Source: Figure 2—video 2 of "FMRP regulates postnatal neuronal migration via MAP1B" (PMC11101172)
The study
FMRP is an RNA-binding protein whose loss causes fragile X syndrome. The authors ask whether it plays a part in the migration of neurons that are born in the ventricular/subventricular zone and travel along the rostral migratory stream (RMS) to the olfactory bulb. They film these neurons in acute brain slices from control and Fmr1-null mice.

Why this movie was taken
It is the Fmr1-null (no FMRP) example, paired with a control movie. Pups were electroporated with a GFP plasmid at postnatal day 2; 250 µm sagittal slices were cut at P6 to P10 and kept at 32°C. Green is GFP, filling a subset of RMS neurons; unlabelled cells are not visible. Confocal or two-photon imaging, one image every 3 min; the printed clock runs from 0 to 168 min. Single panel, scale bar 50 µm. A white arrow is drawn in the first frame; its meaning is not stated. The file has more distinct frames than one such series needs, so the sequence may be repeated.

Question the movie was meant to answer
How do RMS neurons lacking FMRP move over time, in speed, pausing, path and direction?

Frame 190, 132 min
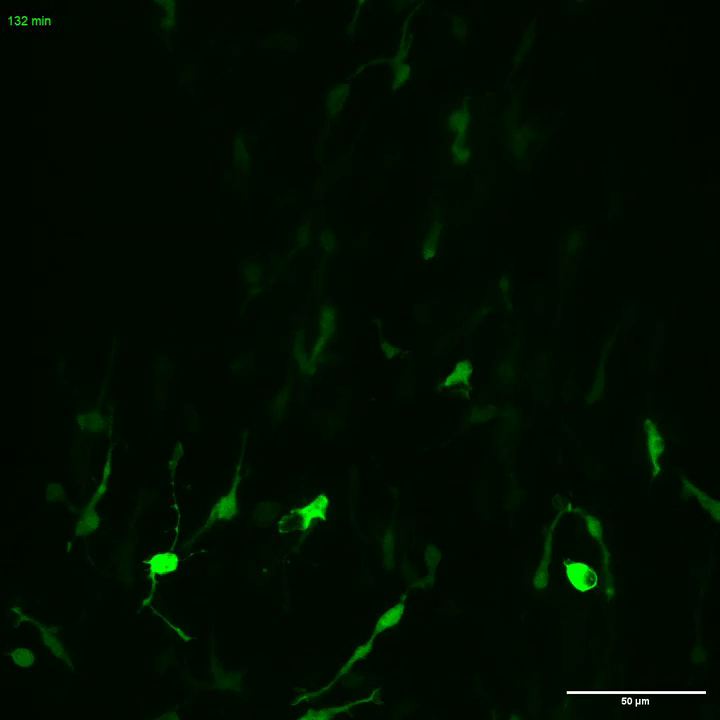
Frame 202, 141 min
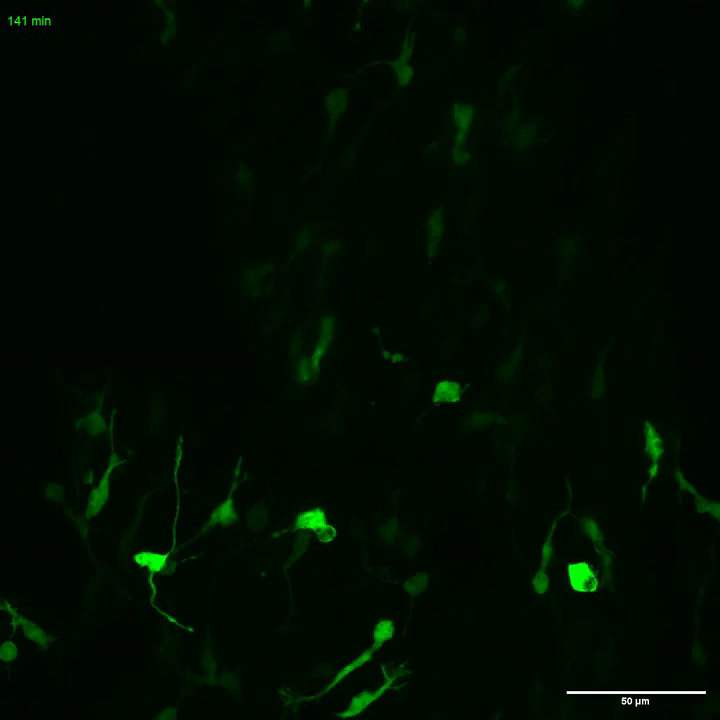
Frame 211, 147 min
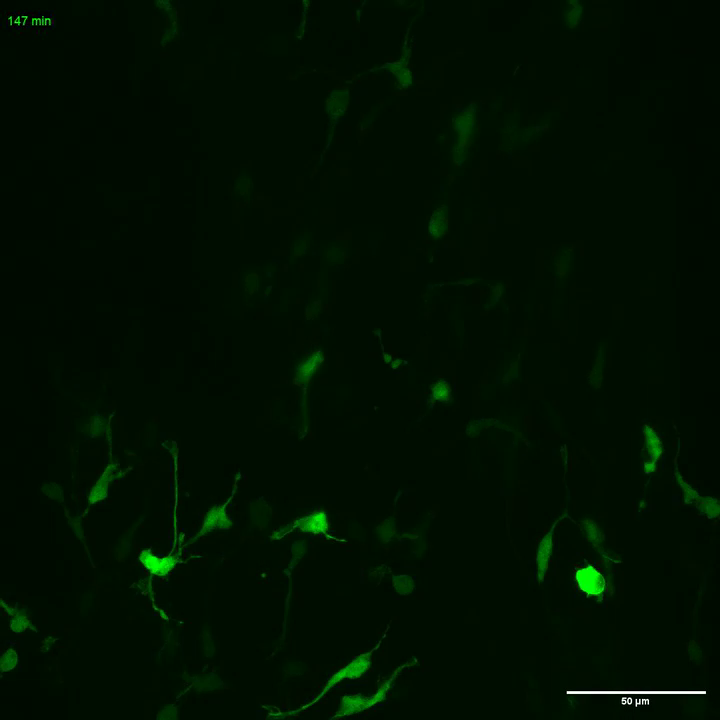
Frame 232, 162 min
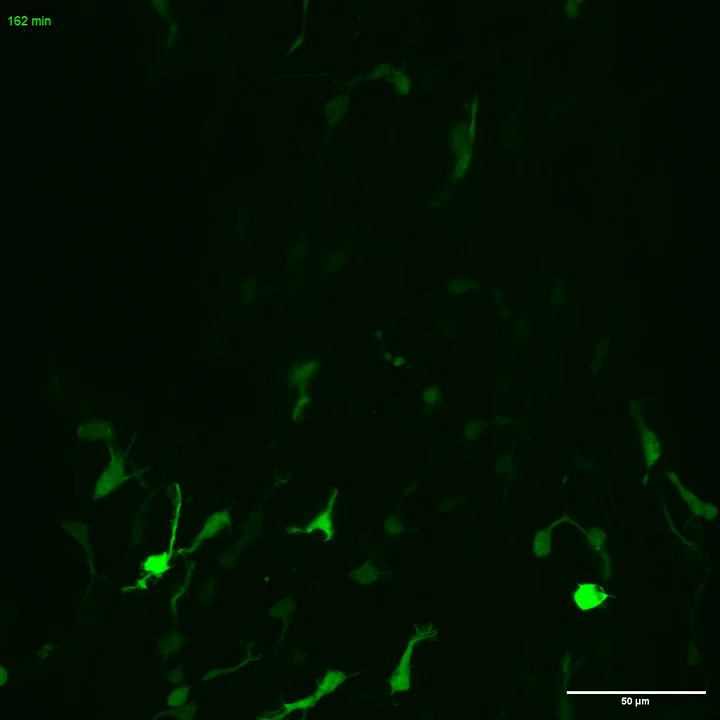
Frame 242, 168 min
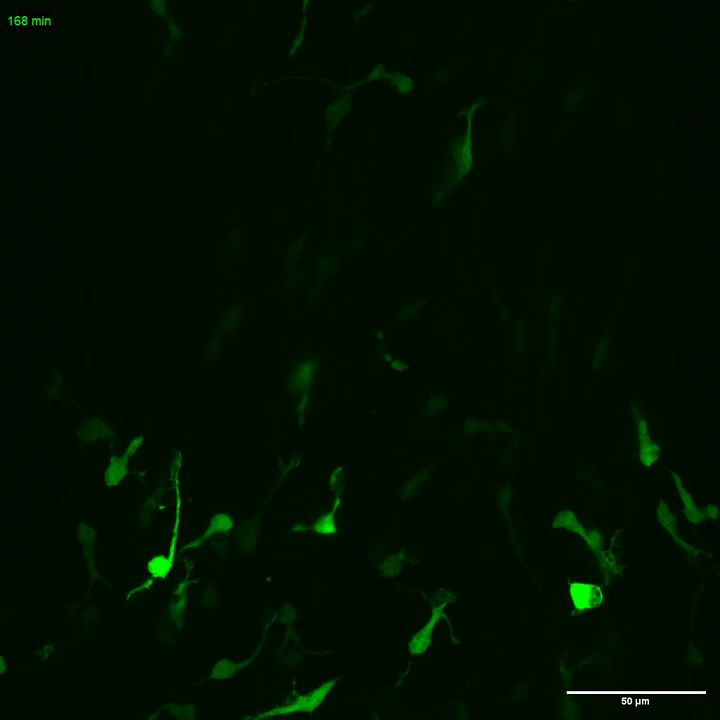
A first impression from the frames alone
A neuron that had travelled well holds two or three long fronts for over 40 min while its soma hardly moves. Seen: after roughly 55 µm of soma travel by 123 min, the leader keeps an older bent process and grows a new one from the opposite side. It then makes a third, looped front at 150-153 min as the older one withdraws, and lengthens the newer shaft again by 168 min. The soma moves only about 5 µm. Process outgrowth is therefore not failing; the step that commits the soma to one process is. Inference: no front gains enough traction or microtubule/centrosome coupling. If this is commoner without FMRP, it would explain long pauses as a failure to resolve polarity rather than a slow motor.

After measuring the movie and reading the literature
A stalled neuron that may be turning round
One young neuron lacking FMRP, after moving against the arrow drawn on the film, stopped for about 45 minutes or more with two fronts, and by the end its newer front, roughly along the arrow, had thickened while the older one had mostly withdrawn; whether it then turned round was not filmed.

Neurons of the rostral migratory stream usually extend one leading process, move the centrosome into it and pull the nucleus after it. The first reader saw an Fmr1-null neuron stall with several fronts and proposed that it could not commit to one.

Two tests that would decide this were not possible: the film stops before the next nuclear step, and the centrosome is unlabelled. What follows describes 1 cell.

The observation holds. The movie is one series of 57 images. The cell moved about 56 µm from 45 to 123 min (identity). From 123 to 168 min its soma moved 2.5 µm raw, or 6 µm after drift correction. Its lower process reached 38 µm. An opposite process appeared at 123-126 min and exceeded 40 µm by 141 min; a side front grew from the base of the old one as its tip withdrew. Two fronts of at least 10 µm coexisted for 42 min, three only briefly.

The interpretation is not supported. The cell had travelled at 160 degrees to the arrow; the new shaft lies at 34 degrees. By the end the shaft signal had risen about fourfold and the old side had shrunk to 11-13 µm. This fits a reversal under way better than a failed choice, but 0 of 1 reversal was completed, and the new shaft itself shortened from 47 to 27 µm before regrowing. Another multi-front cell in the movie went on to move 23.6 µm at 168 degrees to the arrow, and the neighbour's track gives no support.

Dependence on FMRP is untested. In a crude census, cells with two fronts in at least three frames were 3 of 21 null, 3 of 24 control, 3 of 40 null with centrin and 6 of 20 null with MAP1B lowered; only at 15 µm is there a slight null excess, 2 cells against 1. The longest run was in the null movie, but 0 of 3 other movies matched it, and a control neuron showed two ends for about 36 min by eye.

The paper plots the aggregate outcome: more pausing, sinuosity and misdirection and less efficient centrosome cycles. It tracked nuclei and centrosomes, and I found no measure of fronts. MAP1B knockdown rescues pausing but not sinuosity. Reversal through a new soma branch is described in cortical interneurons; what is left is one unfinished example in a null RMS neuron.

Next test: time from first opposite process to the next nuclear step, in control and null cells, with centrin.

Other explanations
1. Ordinary pause with exploration, with no turn to follow, about 25%. For: two-front cells are as common in control (3 of 24) as null (3 of 21); a control neuron had processes at both ends for about 36 min by eye and moved 6-7 µm. Against: one side is thickening and the other withdrawing at the end.

2. Failure to commit to one front (first reader), about 10%. For: 42 min with two fronts; efficient centrosome cycles are fewer in null (33% vs 54%) and knockdown (41% vs 57%). At 15 µm, two-front cell-frames are 14/468 null and 9/430 control (3.0% vs 2.1%), a small difference resting on 2 cells and 1 cell. Against: the cell becomes one-sided by 159-168 min; no excess of cells at 8, 10 or 12 µm (7 of 21 vs 7 of 24; 3 vs 3; 3 vs 3); lowering MAP1B did not lower it (6 of 20).

3. Obstacle, stream edge or slice damage, about 4%. Unlabelled cells are invisible; untested.

4. Artefact, about 1%. Drift and repeats were checked. Saturation hides changes inside the soma, and movement in depth cannot be excluded.

A genotype effect could coexist with any of 1-3; one movie per genotype cannot test it.

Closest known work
Nearest, opened: PMC10695954, cortical interneurons. Same: a new branch from the soma, selected by the centrosome, with withdrawal of the former leading process, reverses polarity. Differs: cortical interneurons, no FMRP. Left as new: only one timed example in an Fmr1-null RMS neuron, unfinished.

PMC4422745, opened: drebrin in RMS neuroblasts. Same: branched, misoriented and two-ended cells, in slices from P2-electroporated pups. It calls two-ended cells very rare in control tissue, which goes against my 3 of 24 control census and may reflect touching cells in mine. Differs: drebrin, not FMRP; no matching reversal time course in the passages read.

PMC4324876, opened: exploratory against directed RMS neuroblasts; disturbed guidance raises exploratory movement and immobile time. Differs: no process sequence in the passages read.

Not opened: PMC6433925 (Fmr1 and the multipolar-to-bipolar transition in cortex, abstract); PMC11412908 and PMC7642122; La Fata 2014, as cited by the source. A 2011 report of RMS neuroblasts turning is from memory and was not found.

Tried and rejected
1. Soma track before about 39 min: on the wrong cell.
2. Automatic front census at 8, 10, 12 and 15 µm: finds the case (126-153 min) but undercounts it, splits touching cells, and its counts were not checked cell by cell. It cannot prove equality between genotypes.
3. Test of whether neighbours also reverse along the arrow: not supported by tracking.
4. Centrin movie: a redirecting cell at about 96-126 min, but red signal too diffuse in these views to place the centrosome.
5. Repeated series: rejected.
6. Threshold 35 for length: breaks the thin shaft, so 25 was used.

